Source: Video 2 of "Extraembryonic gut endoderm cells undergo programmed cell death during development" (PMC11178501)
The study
The authors label the embryonic and extraembryonic lineages of mouse embryos in two colours, to follow the cells of extraembryonic origin that join the embryonic gut endoderm. A diploid mCherry-expressing morula is aggregated with diploid GFP-expressing mouse embryonic stem cells. Cells of embryonic origin then express GFP and cells of extraembryonic origin express mCherry, both constitutively.

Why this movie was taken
It is the second of two example embryos without added dye, dissected at E7.5 and cultured ex utero (Matrigel, rat serum/DMEM-F12, 37 °C, 5% CO2) on a confocal laser scanning microscope. No mutation or drug treatment is described. Green is EGFP, magenta is mCherry. The movie opens on an overview of the embryo (0 min, scale bar 100 µm) with a yellow box, and ends on a magnified view (180 min, scale bar 20 µm), presumably of the boxed region. The frame interval is not stated; images are probably maximum-intensity projections, as in the related figure.

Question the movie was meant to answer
How do the mCherry cells lying among the GFP cells of the embryo behave over about three hours?

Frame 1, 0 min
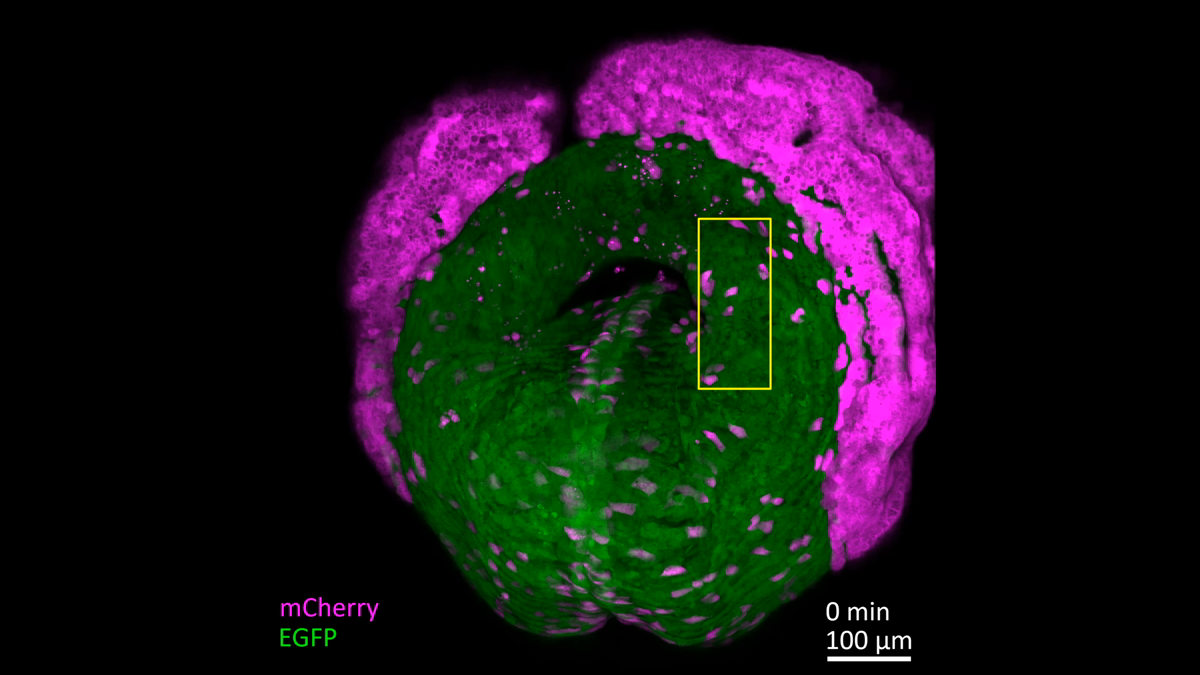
The ventral surface of this E7.5 embryo is an endoderm sheet of mixed ancestry. Known work shows that epiblast-derived definitive endoderm inserts into the overlying visceral endoderm during gastrulation and disperses it without displacing it completely, so the early gut keeps extraembryonic descendants. Here constitutive EGFP marks embryonic origin and mCherry extraembryonic origin, so both report ancestry rather than current identity.

That intermixing is already well advanced. Single mCherry cells and small clusters lie among EGFP cells across the embryo, while the flanking extraembryonic tissue, probably mostly yolk-sac visceral endoderm, remains a continuous mCherry sheet. Its cells hold round unlabelled spaces, consistent with the large vacuoles of absorptive visceral endoderm. The gut is beginning to fold: a deep recess, probably the forming foregut pocket, receives a midline strip rich in transversely elongated mCherry cells.

The mCherry cells are not all alike. Many are intact and angular, as expected of cells integrated in an epithelium, but around the presumed foregut opening some mCherry is in small round specks. These may be fragments of dying cells, possibly engulfed by neighbours, though one frame cannot show this. The boxed region, beside the recess, holds mostly intact cells, so following it tests whether they persist, move, divide or break up.

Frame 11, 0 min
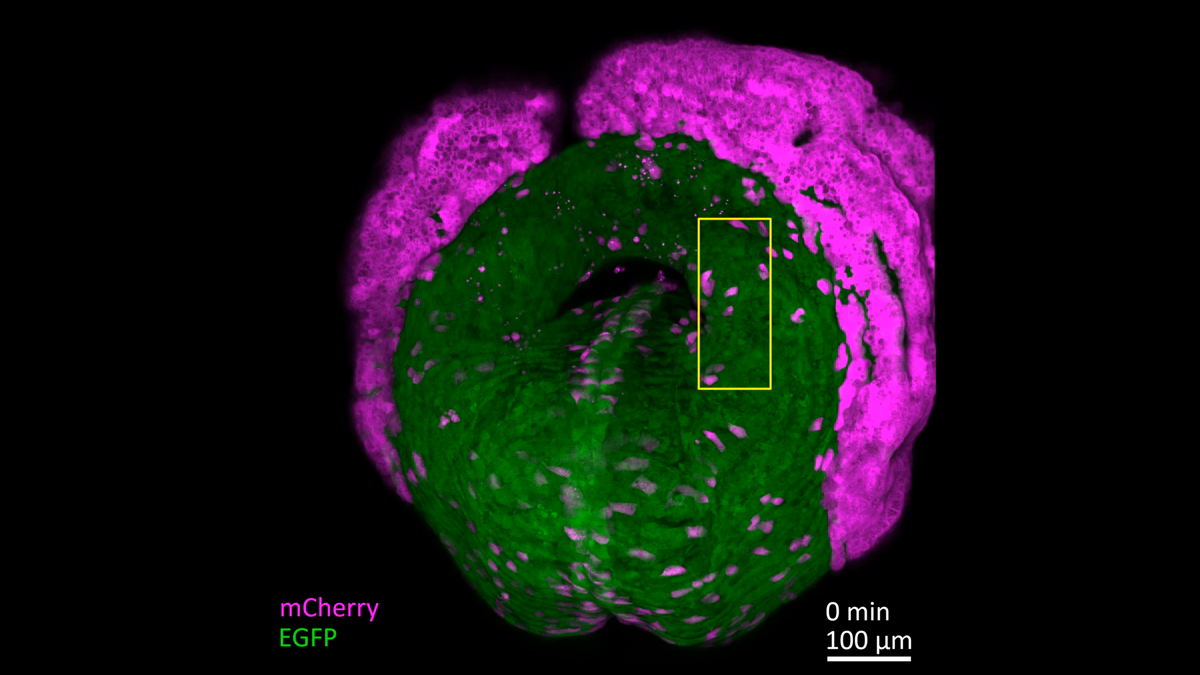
The embryo has not advanced in time: the clock still reads 0 min, and every mCherry cell, speck and fold keeps its position and shape. This is the opening view being held, so the stillness is not evidence that the endoderm is static or that the mCherry cells are stably integrated.

It does fix the starting state for the boxed region beside the presumed foregut opening. About a dozen mCherry bodies lie there, several of them dim or cut by the box's edge, mostly single or in pairs among EGFP neighbours, with almost none of the small specks seen around the front of the recess. Most can therefore be followed individually. If these cells are healthy members of the epithelium, they should keep their outlines and move or divide with their neighbours. If they are being eliminated, they should round up, shrink or break into specks like those nearby.

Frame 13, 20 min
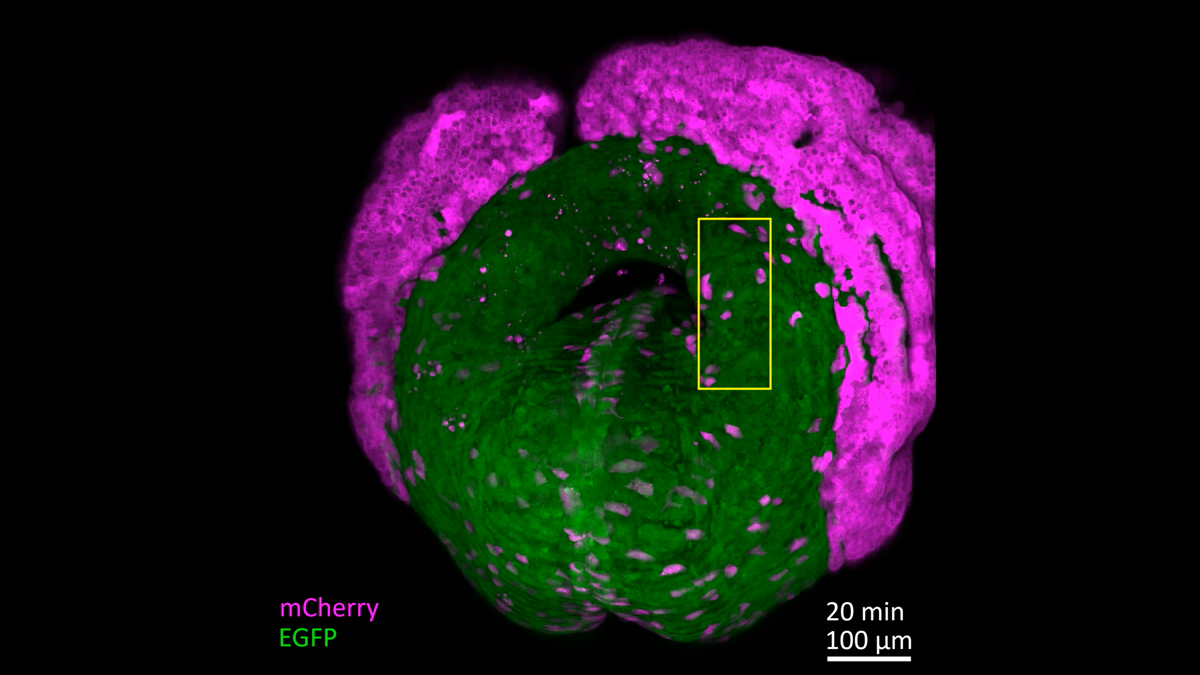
Some mCherry cells are now breaking apart, which suggests that part of the extraembryonic-derived population is being eliminated. On the flank opposite the boxed region, near the extraembryonic border, a small group of intact cells at 0 min has become a scatter of round bodies by 20 min. A nearby cluster, already lobed, has split into smaller pieces. Fragmentation this fast, with the pieces staying together, fits apoptosis, although no death marker confirms it. The earlier specks are therefore probably remnants of similar deaths, and many are still there. Neighbouring EGFP cells may engulf such fragments, but uptake cannot be resolved here. The surrounding EGFP tissue shows no visible gap, although EGFP signal from other depths could hide one.

Death is selective: nearby single mCherry cells, the midline strip and the boxed cells keep their outlines, with only small shifts. Extraembryonic ancestry alone therefore does not doom a cell within this interval; local position or cell state may set the timing.

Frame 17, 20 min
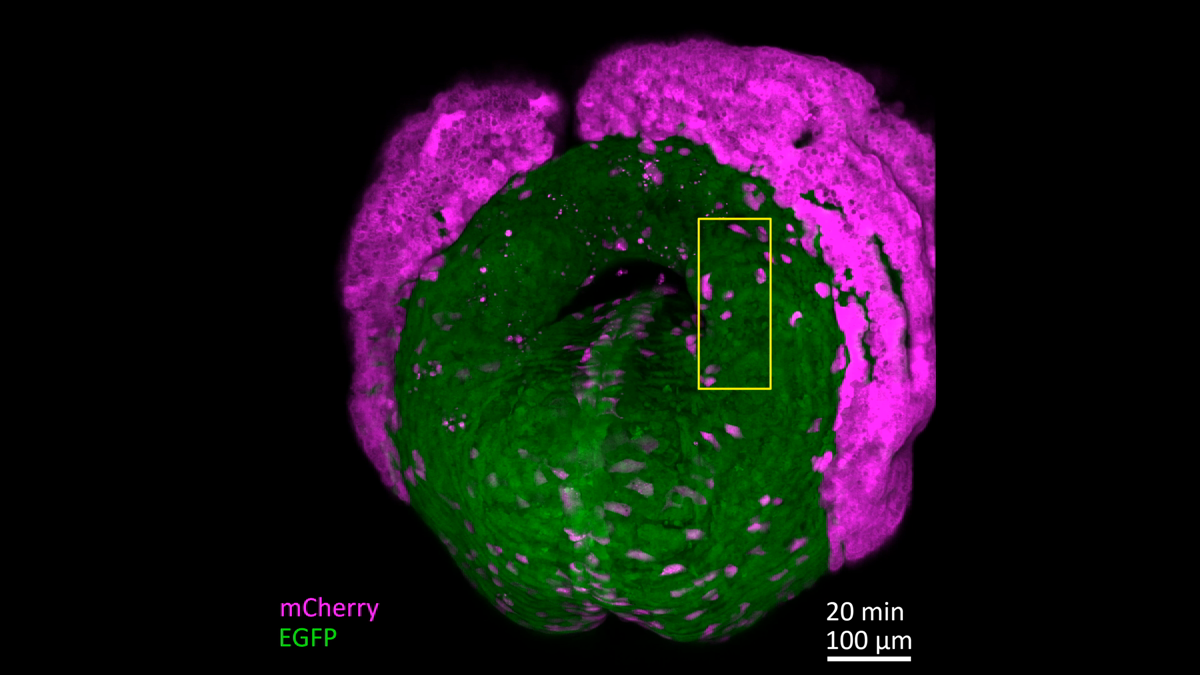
The embryo has not advanced: the clock still reads 20 min, and the mCherry cells, fragment clusters and foregut recess are unchanged. This is a held time point, so the stillness says nothing about whether fragments are being cleared or whether intact cells are anchored in the endoderm.

The hold does suggest that the embryo was sampled about every 20 min. Apoptotic rounding and blebbing can finish within such a gap, so a cell could pass from intact to fragmented between two views.

The boxed mCherry cells remain compact and separate among EGFP neighbours. Their survival past 20 min is therefore still untested, and the next time point will show whether fragmentation spreads to them.

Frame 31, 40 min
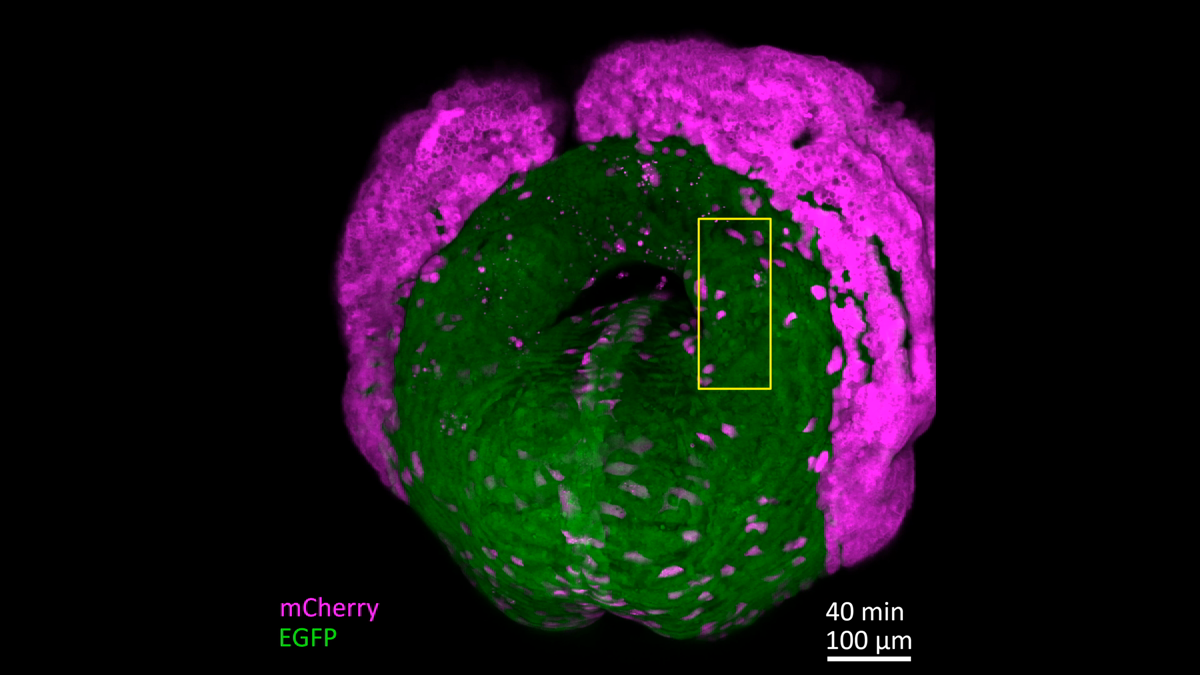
Fragmentation has now reached the boxed region. One mCherry cell near its outer side, whole at 20 min, is a bright compact body beside a dim patch of small pieces at 40 min, which suggests apoptosis. The other boxed cells remain whole, so each cell probably commits separately rather than the group dying together. Just beside the front of the foregut recess, a clump of mCherry bodies also breaks into finer specks.

The fragment groups on the opposite flank and one round body there look fainter. Intact mCherry cells on that flank dim too, so this may be a change in depth and cannot be read as uptake or digestion. mCherry is known to stay fluorescent in lysosomes (PMC3931630), so specks could outlast the cells that made them.

Intact boxed cells shift about 4–11 µm toward the midline or tailward. The trunk and opposite flank shift about 2–5 µm in the same lateral direction, so part of this is movement of the whole embryo. The rest fits tissue folding or tilt better than independent migration.

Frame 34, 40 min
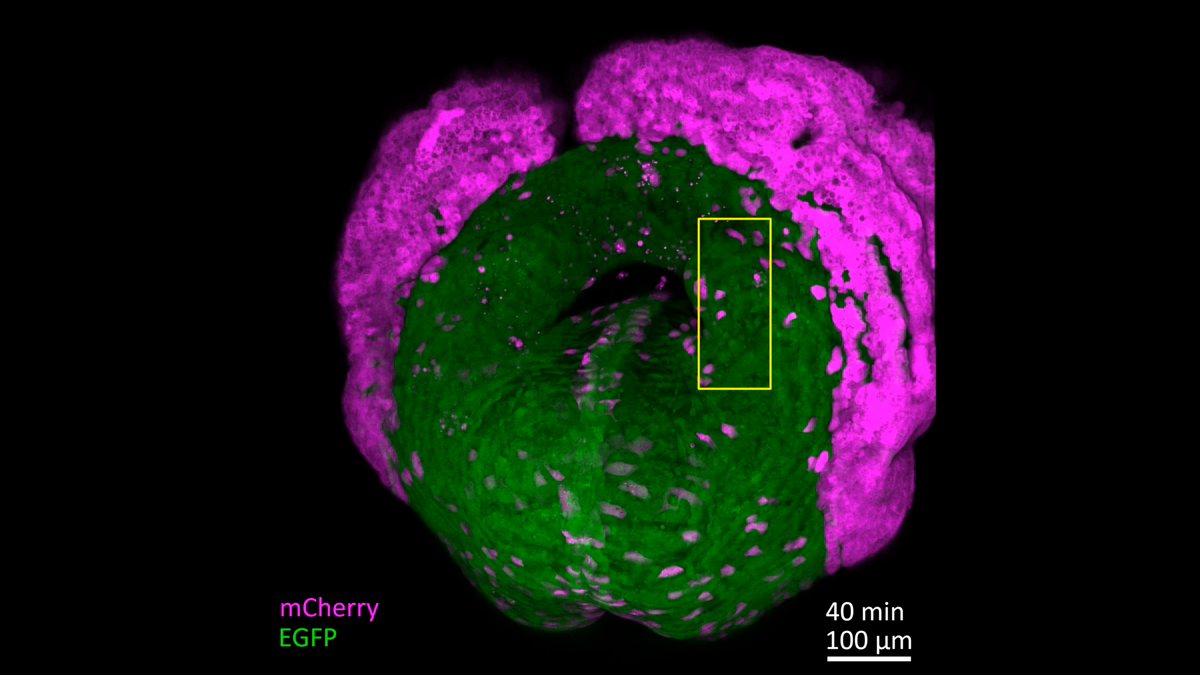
The embryo has not advanced: the clock still reads 40 min, and the mCherry cells, fragment groups and foregut recess are unchanged. This held time point says nothing about whether remnants are being cleared or intact cells are stably anchored.

It does allow a closer reading of the breaking boxed cell: it is one bright, compact body beside a dim, speckled patch, not evenly small pieces. That fits a cell caught partway through apoptosis, with a condensed remnant and shed blebs, though a small intact cell lying next to older debris would look similar. EGFP signal overlaps the speckled patch, as expected if a neighbour has engulfed it, but a projection would also merge debris lying above or below an EGFP cell.

The other boxed mCherry cells have smooth, whole outlines. If the compact body is dying, it should shrink or split by the next time point; an intact cell should keep its shape.

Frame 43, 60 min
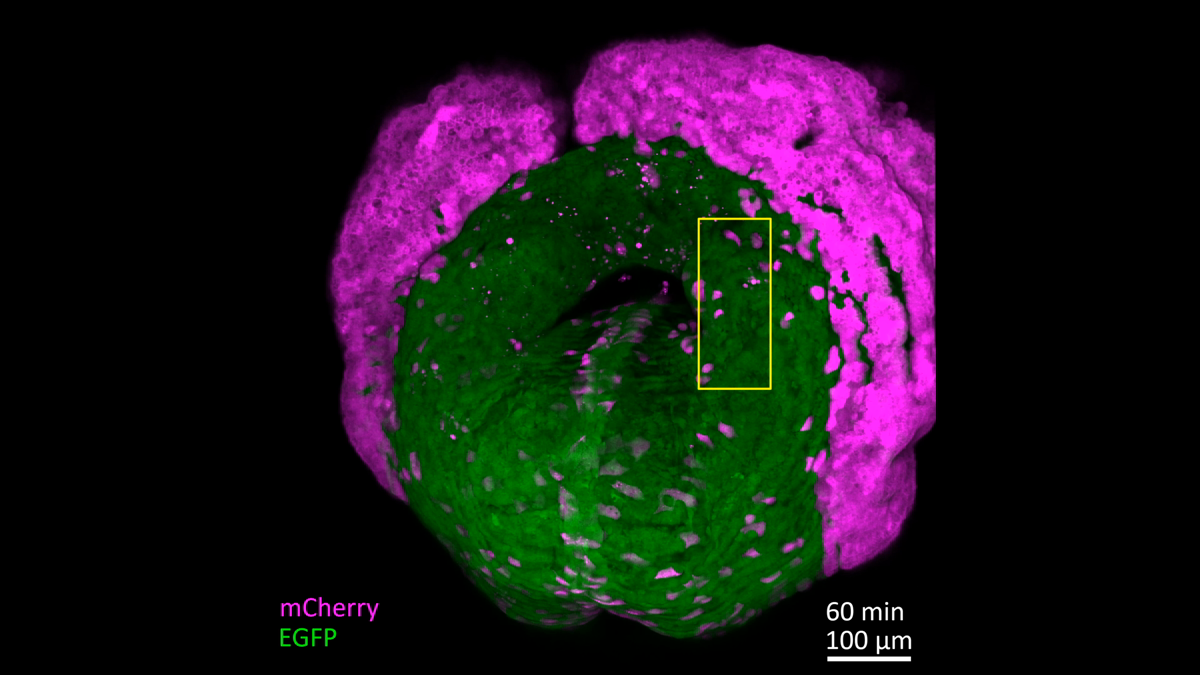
The breaking boxed cell keeps coming apart: at 60 min its bright core remains the largest piece, but a row of small bright bodies now lies beside it. That is the outcome expected of a dying cell, so apoptosis is now likelier than a healthy cell beside old debris. Most other boxed mCherry cells stay whole and recognizable, with only small shifts and shape changes. Just ahead of the foregut recess, another mCherry cell that was whole at 20 min is a loose cluster of small pieces, so death again strikes scattered single cells.

On the opposite flank, the two fragment groups persist and regain some brightness, with no net loss of bodies. Their remnants are therefore not clearly being digested yet, and the dimming seen at 40 min was probably a change in depth. One round body there also brightens, which could likewise be depth rather than concentrating mCherry. The EGFP tissue still shows no visible gap.

The outer edge of the extraembryonic sheet on that flank moves outward by about 7 µm, probably through tissue expansion or tilt, while its inner border and the midline strip shift little.

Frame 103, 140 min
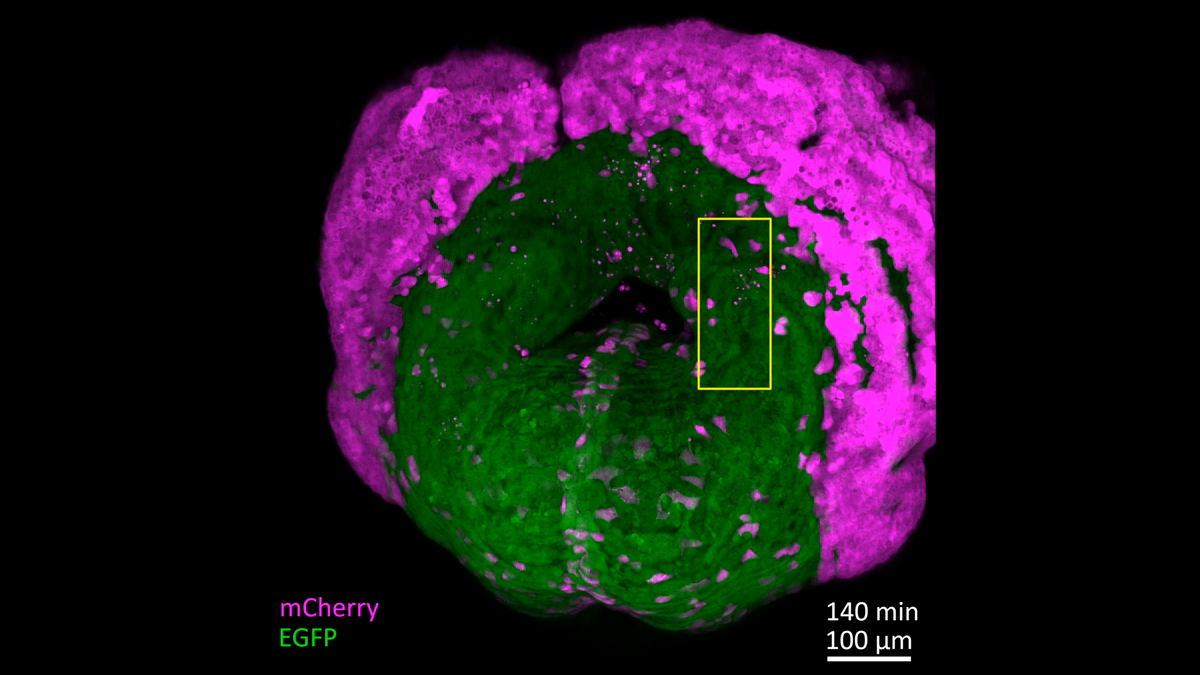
The embryo is losing further mCherry cells and thinning out old remnants while the gut folds. Just outside the box, an mCherry cell next to a surviving boxed cell is whole at 60 min, shrinks to about half its area by 80 min, and by 100–140 min is a small dense round body with faint specks, which fits apoptosis. In the box, the earlier dead cell's pieces become a looser scatter of fainter, smaller specks, as expected if EGFP neighbours digest or disperse them. On the opposite flank, one fragment group becomes finer and loses about 40% of its mCherry signal, and specks appear beside a cluster at the extraembryonic border. Other boxed cells and many trunk cells remain whole, supporting selective death.

The presumed foregut opening changes from a low arch to a taller peak, and its anterior lip shifts tailward by roughly 12 µm. The front of the midline strip moves a similar distance the same way while the strip behind it moves little, and boxed cells near the opening drift toward it together, favouring tissue folding over individual migration, though tilt may contribute.

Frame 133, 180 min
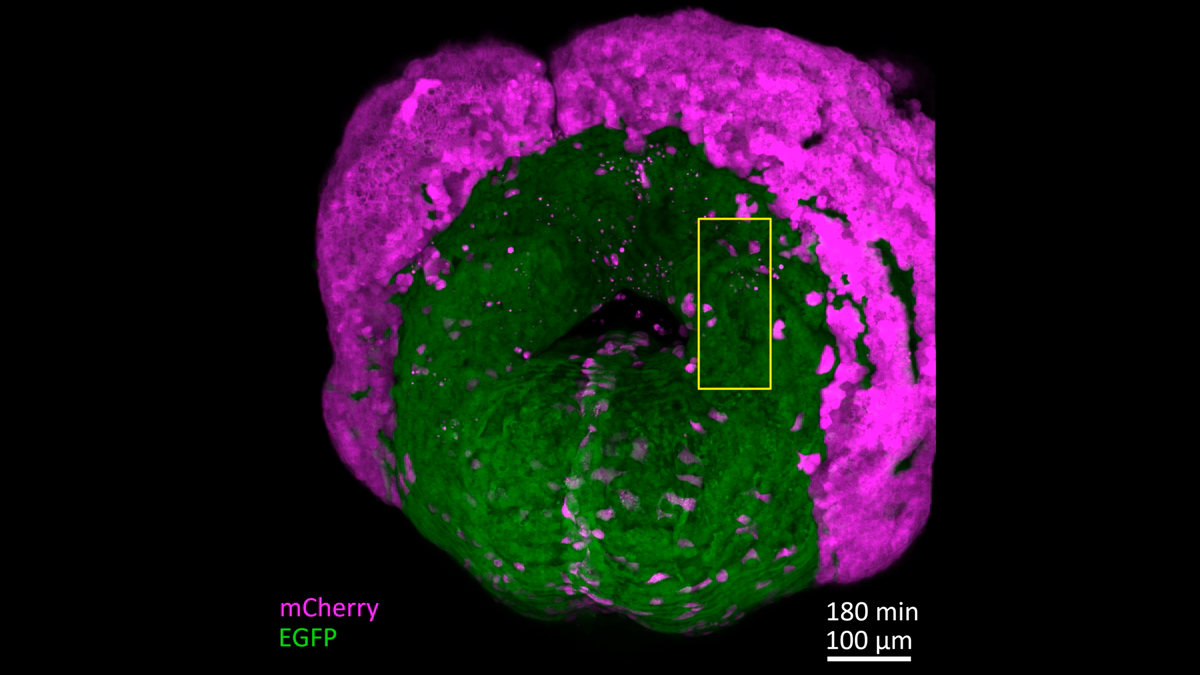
The foregut keeps folding while dead mCherry cells persist as remnants, and no new death is clear in this interval. On the flank opposite the box, a bright round body lies on a dim, angular mCherry cell at 140 min and sits beside it by 180 min, with the dim cell still there. The body is therefore probably an older remnant lying over or held in that cell, not the cell itself condensing. Specks persist beside the nearby extraembryonic border cluster, and just outside the box the second dead cell remains as one dense round body and several specks.

In the box, the first dead cell's specks stay widely scattered but are fainter. The surviving neighbours do not shrink: the medial ones slide toward the opening and are cut off by the box's edge, so the box loses cells from view rather than by visible death.

The opening's anterior lip moves roughly another 15–20 µm tailward and the front of the midline strip follows by about 6 µm, fitting continued folding. Many trunk mCherry cells keep whole outlines through 180 min, so elimination remains selective, and the persisting specks show that clearance is slower than fragmentation.

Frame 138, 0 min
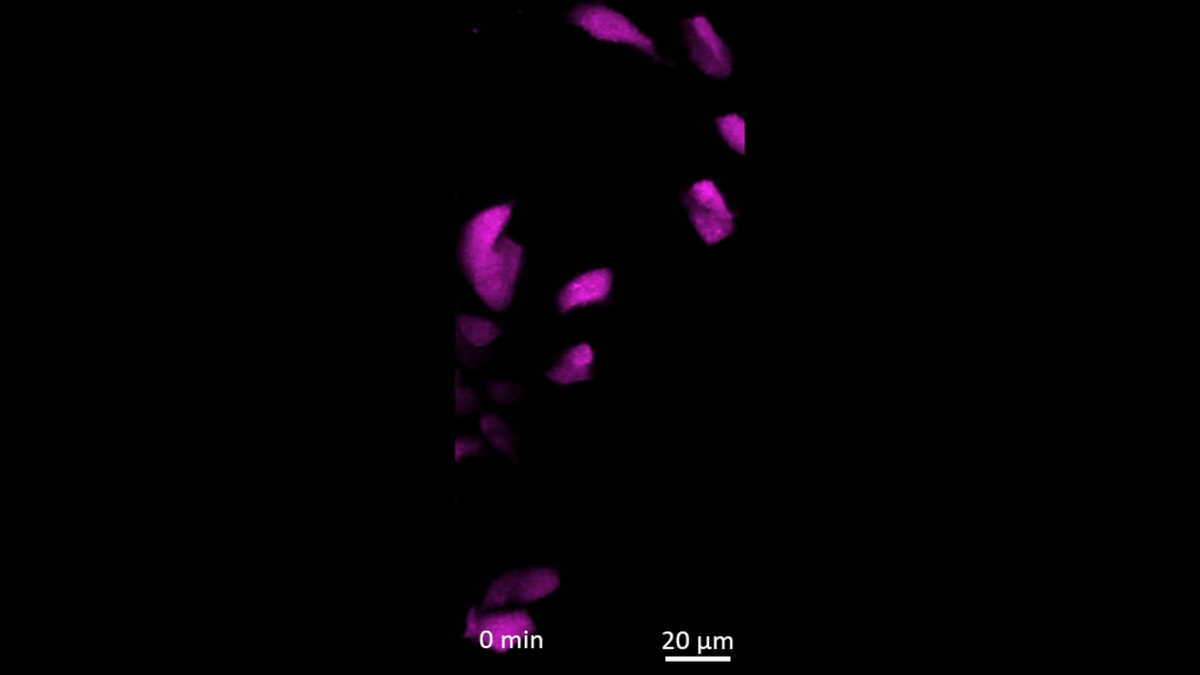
The boxed mCherry cells start as a largely intact population: the movie has returned to 0 min at higher magnification, so this is the same tissue before the losses described above, not recovery. EGFP is not shown here, so the dark spaces are not gaps; the overview shows EGFP neighbours filling them.

Most cells are roughly 15–30 µm long, with smooth, angular or tapered outlines and mCherry spread through the cell body, as expected of living cells held in an epithelium. Only an isolated tiny speck lies near the anterior end. The angular cell toward the outer side is whole and probably the one that later breaks apart, which would make its specks new remnants rather than old debris.

Cells beside the foregut opening are dimmer, perhaps because they lie deeper. The large notched body near them may be two touching cells.

